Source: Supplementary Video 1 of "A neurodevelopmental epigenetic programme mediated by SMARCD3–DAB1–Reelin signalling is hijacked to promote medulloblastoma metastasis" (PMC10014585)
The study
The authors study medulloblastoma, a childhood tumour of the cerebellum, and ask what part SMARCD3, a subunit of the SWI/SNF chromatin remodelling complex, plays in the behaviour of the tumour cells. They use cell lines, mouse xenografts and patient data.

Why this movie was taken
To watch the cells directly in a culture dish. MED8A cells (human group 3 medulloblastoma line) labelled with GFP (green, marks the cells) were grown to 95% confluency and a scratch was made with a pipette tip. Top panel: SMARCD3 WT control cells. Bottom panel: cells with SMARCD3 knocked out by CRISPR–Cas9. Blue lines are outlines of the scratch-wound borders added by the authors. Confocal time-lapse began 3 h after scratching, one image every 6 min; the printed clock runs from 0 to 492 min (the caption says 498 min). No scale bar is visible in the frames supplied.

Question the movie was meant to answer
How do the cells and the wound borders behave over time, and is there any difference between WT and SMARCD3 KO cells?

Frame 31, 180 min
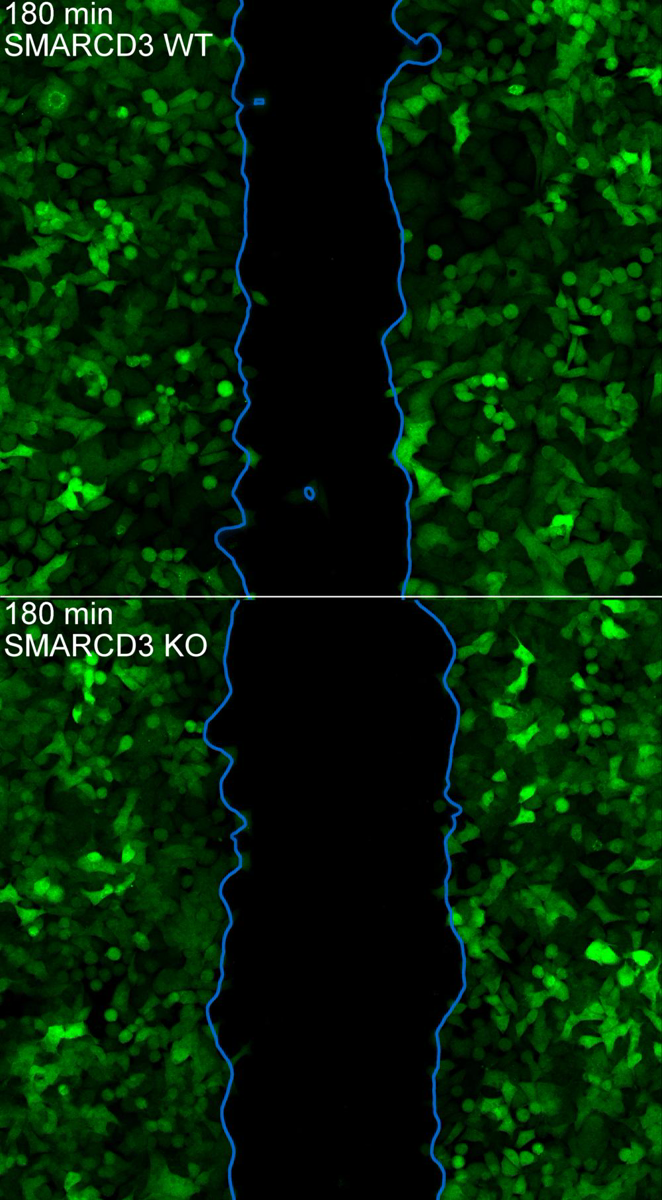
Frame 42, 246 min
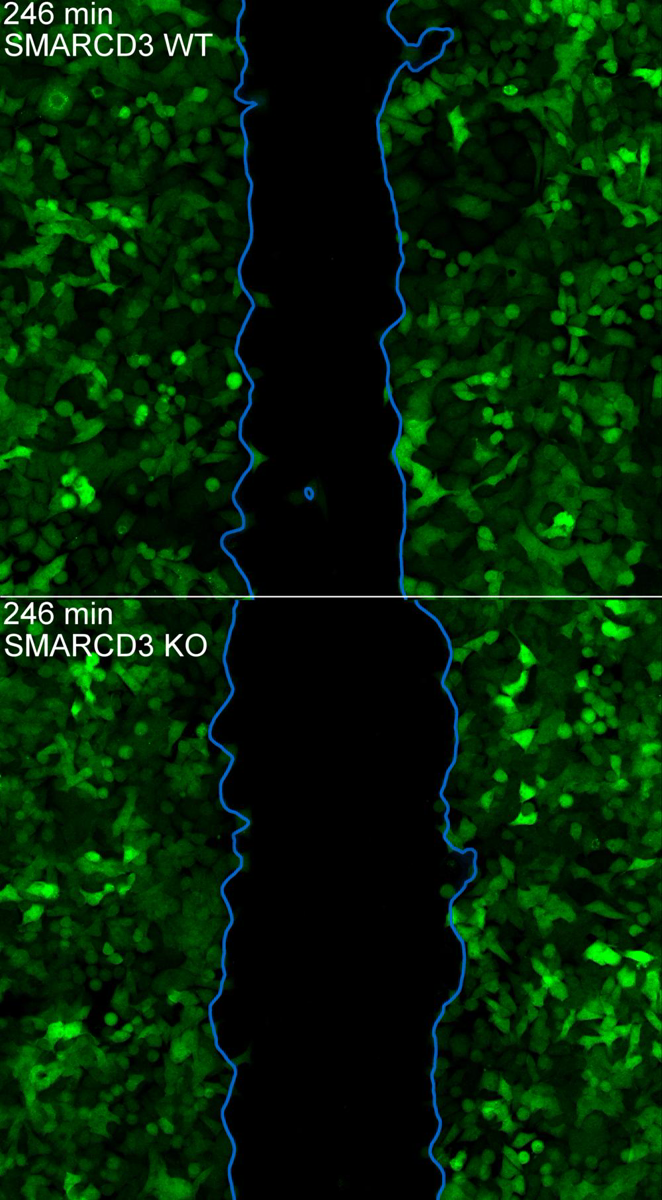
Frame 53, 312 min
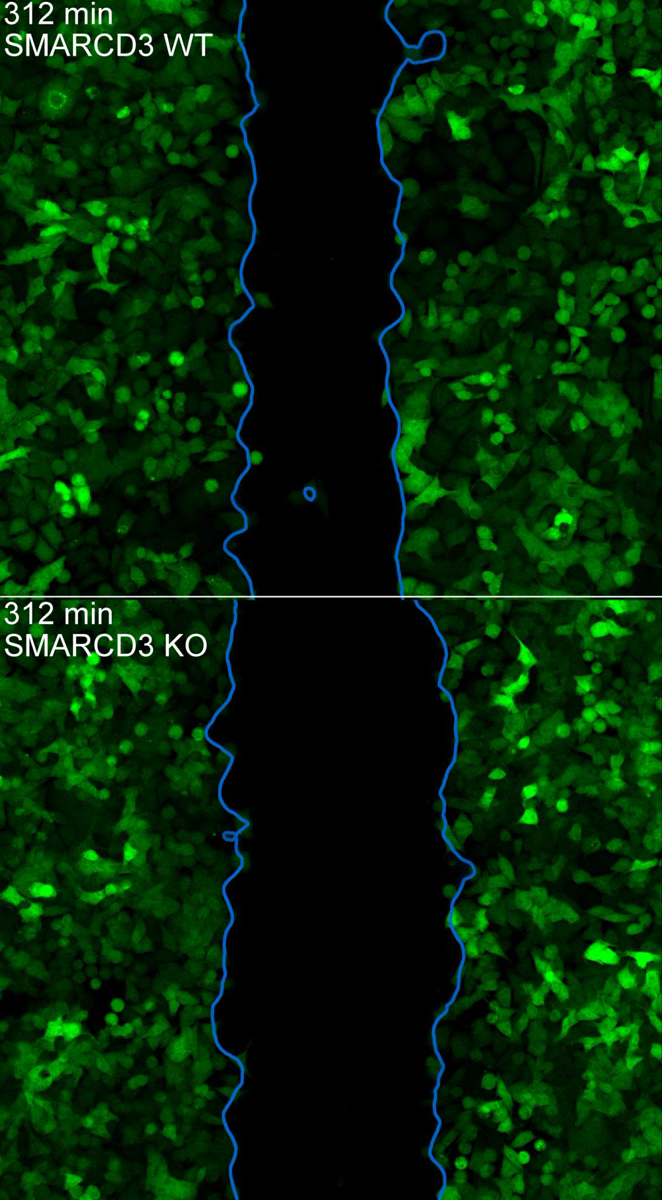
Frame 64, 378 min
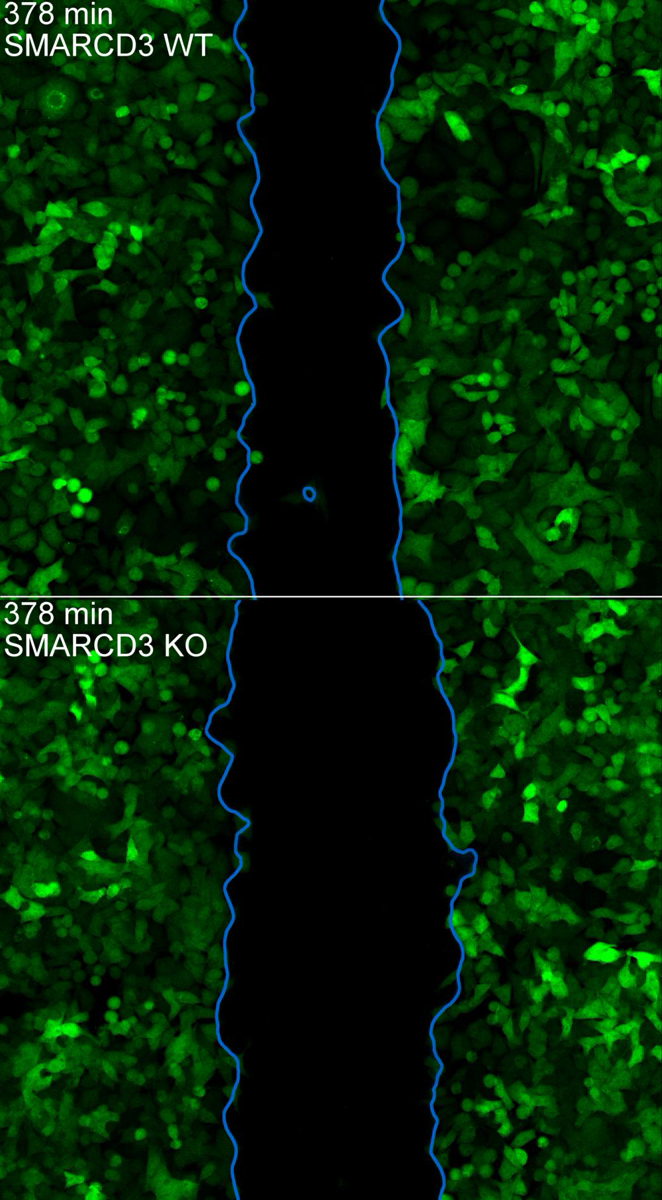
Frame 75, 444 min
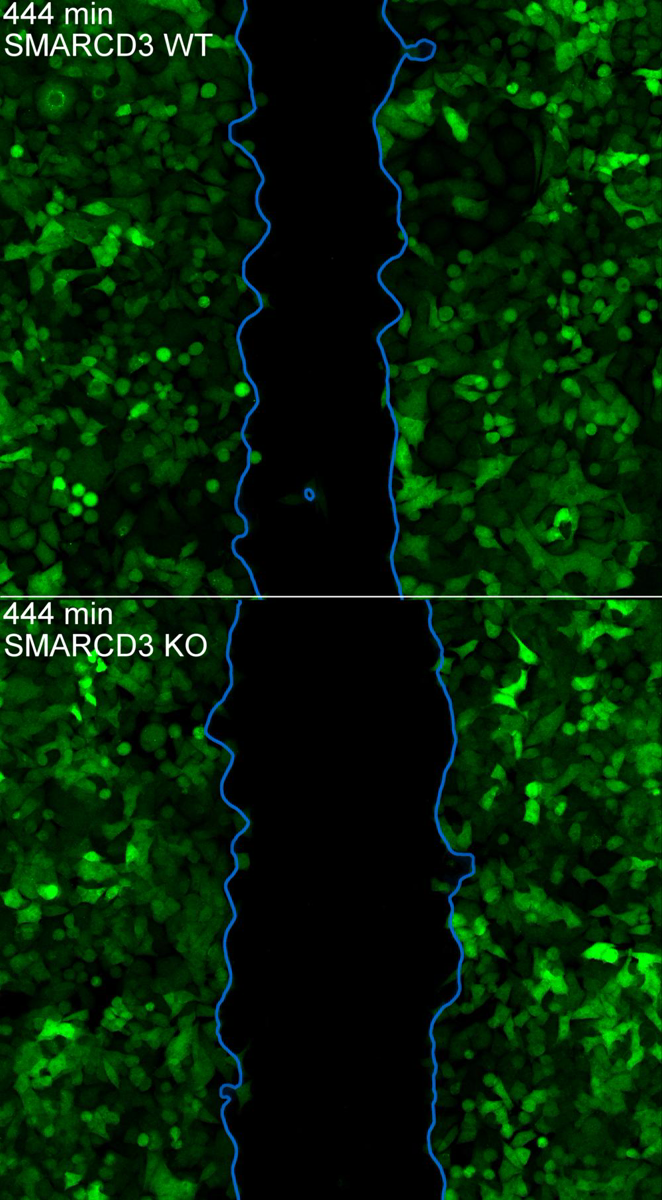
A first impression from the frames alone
A crescent-shaped WT cell appears to close into a ring around a round body. Frames: a moderately GFP-positive cell is curved like a crescent at about 150–192 min. By about 360 min the same place holds a ring with a round body inside, and it persists to 492 min. This is separate from the ring-containing cell already present at 0 min, so it may be a case where formation is caught. Established knowledge: cell wrapping, one tumour cell curved around another, is a recognised histological feature of anaplastic and large-cell medulloblastoma, and group 3 tumours often have this histology. Inference: this could be wrapping, or entosis, forming live. A cell rounding around its own vacuole or nucleus, or two overlapping cells, would look similar.

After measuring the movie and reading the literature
Crescent breaks apart; a later ring opens nearby
In the one place described, an arc of tumour cells opened up instead of closing, and a ring with a dim centre of unknown content appeared later in one compact cell beside it, so engulfment is not shown.

The film shows a wound in a sheet of GFP-labelled medulloblastoma cells. In the left wild-type sheet, level with the bright round margin cell, a bright arc bends over a dim patch at about 114-200 min. Late in the film a ring with a dim centre lies nearby. Both images are real. The claim that one becomes the other fails in the one case there is.

The labels needed to say what the ring contains (nuclear, membrane, second colour, depth) are absent, so its nature is untested.

Seen frame by frame, the arc opens. The patch is most enclosed at 174 min (16 of 16 directions brighter than its centre) and 10-13 of 16 from 186 to 306 min. The arc resolves into an upper body, an elongated one and a compact lower cell. The ring develops in the compact cell, about 13 px away, hinted at from 360 min and lasting from 396 min. It widens from 6.5 to 11 px and its centre darkens from 0.69 to 0.45 of the rim, with a relapse at 438 min. Drift and repeated frames were not found.

Could a dim neighbour have entered? A dim patch lies against the cell until about 354 min, and the new dip appears 9 px away one frame later. A test for both as separate closed minima came out negative, so entry is not excluded. Against entry, the first dip is shallow (95 grey levels against 47 for the patch) and no body is seen crossing. I lean weakly to a lumen opening inside the cell, about 45%. Against that, the centre stays at 52 grey levels while a dark hole in another wild-type cell reads 2-12. Overlap, about 28%, and a nucleus or focus change, about 17%, remain open. Area and total GFP rise a little, which does not decide.

I claim nothing about frequency or about SMARCD3. My ring detectors mostly counted packed cells and gaps, and an apparent knockout hole proved to open sideways. The other two movies are not fair tests.

The paper uses the film for migration. Extended Data Fig. 2j plots tracks and speed, and the passages found mention no such structure. Vacuolated brain tumour cells and entosis in adherent layers are described with far stronger evidence. Nothing new remains.

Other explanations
(a) Overlap, a dim cell above or below the compact cell: about 28%. For: residual centre signal of 52; area up about a quarter, summed GFP up a little; a dim patch lies against the cell until frames 60-64. Against: the first dip is shallow (95 against 47 for the patch), and no body is seen crossing.
(b) Nucleus or change of focal plane: about 17%. For: a single round dim centre, relapse at frame 74. Against: by eye, nuclei in Video 2 are as bright as or brighter than cytoplasm; not measured.
(c) Entosis or wrapping: about 8%. For: dim body in a ring; 9-px jump between frames 60 and 61 could be entry. Against: the arc is open before the ring exists; no inner cell is followed in; no second nucleus shown.
(d) Debris or dying cell: about 2%; smooth edge and retained GFP.
(e) Drift, duplicate frames or saturation: not supported by checks.

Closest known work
Nearest opened for the preferred reading: PMC4329815 (passages), a review of macropinosome-derived vacuoles; glioblastoma cells fill with large clear vacuoles, and it cites Li et al. 2010 on NGF/TrkA-driven vacuolisation in Daoy medulloblastoma cells (not opened). Same: enlarging compartment in a brain tumour cell. Differs: stimulated or drug-treated, many vacuoles, usually lethal, origin tested; here one ring, untreated, content untested.
Nearest opened for the first reader's reading: PMC5505699 (passages), mitosis-driven entosis in adherent epithelial and cancer cells with entry filmed and verified by markers; entry is not seen here.
PMC7563411 (passages): entosis criteria include a crescent nucleus and a surrounding vacuole; not testable here.
PMC5342458 (not opened; abstract): vacuolisation is well known in mammalian cells.
Searches gave no live medulloblastoma cell-in-cell match among top results. Nothing is left as new: one unlabelled ring.

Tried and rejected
WT versus KO ring counts: the detector gave 1,242 WT and 957 KO tracks, dominated by packed dim cells; a stricter version gave 22-41 hits per panel and frame, mostly gaps by thumbnail. No count is used. First run returned nothing.
Two-minima test of patch against ring: did not give two closed minima in any of frames 54-66, so my earlier statement that both are seen in frames 62-64 is withdrawn; the patch is a shoulder there.
Other holes: the KO one at (42,1076) looked like a growing hole but by frames 60-83 it opens sideways between lobes, and its tracking drifted, so it is withdrawn as a vacuole. WT (562,527) is an irregular gap. WT (515,266) is a stable dark hole of unknown nature.
Right-sheet alternatives at (605,405) and (610,180) are groups of cells. Positive control, the 0-min ring: 16 of 16 by frame 25 but 3 of 16 at frame 1, so the sector measure can miss rings.

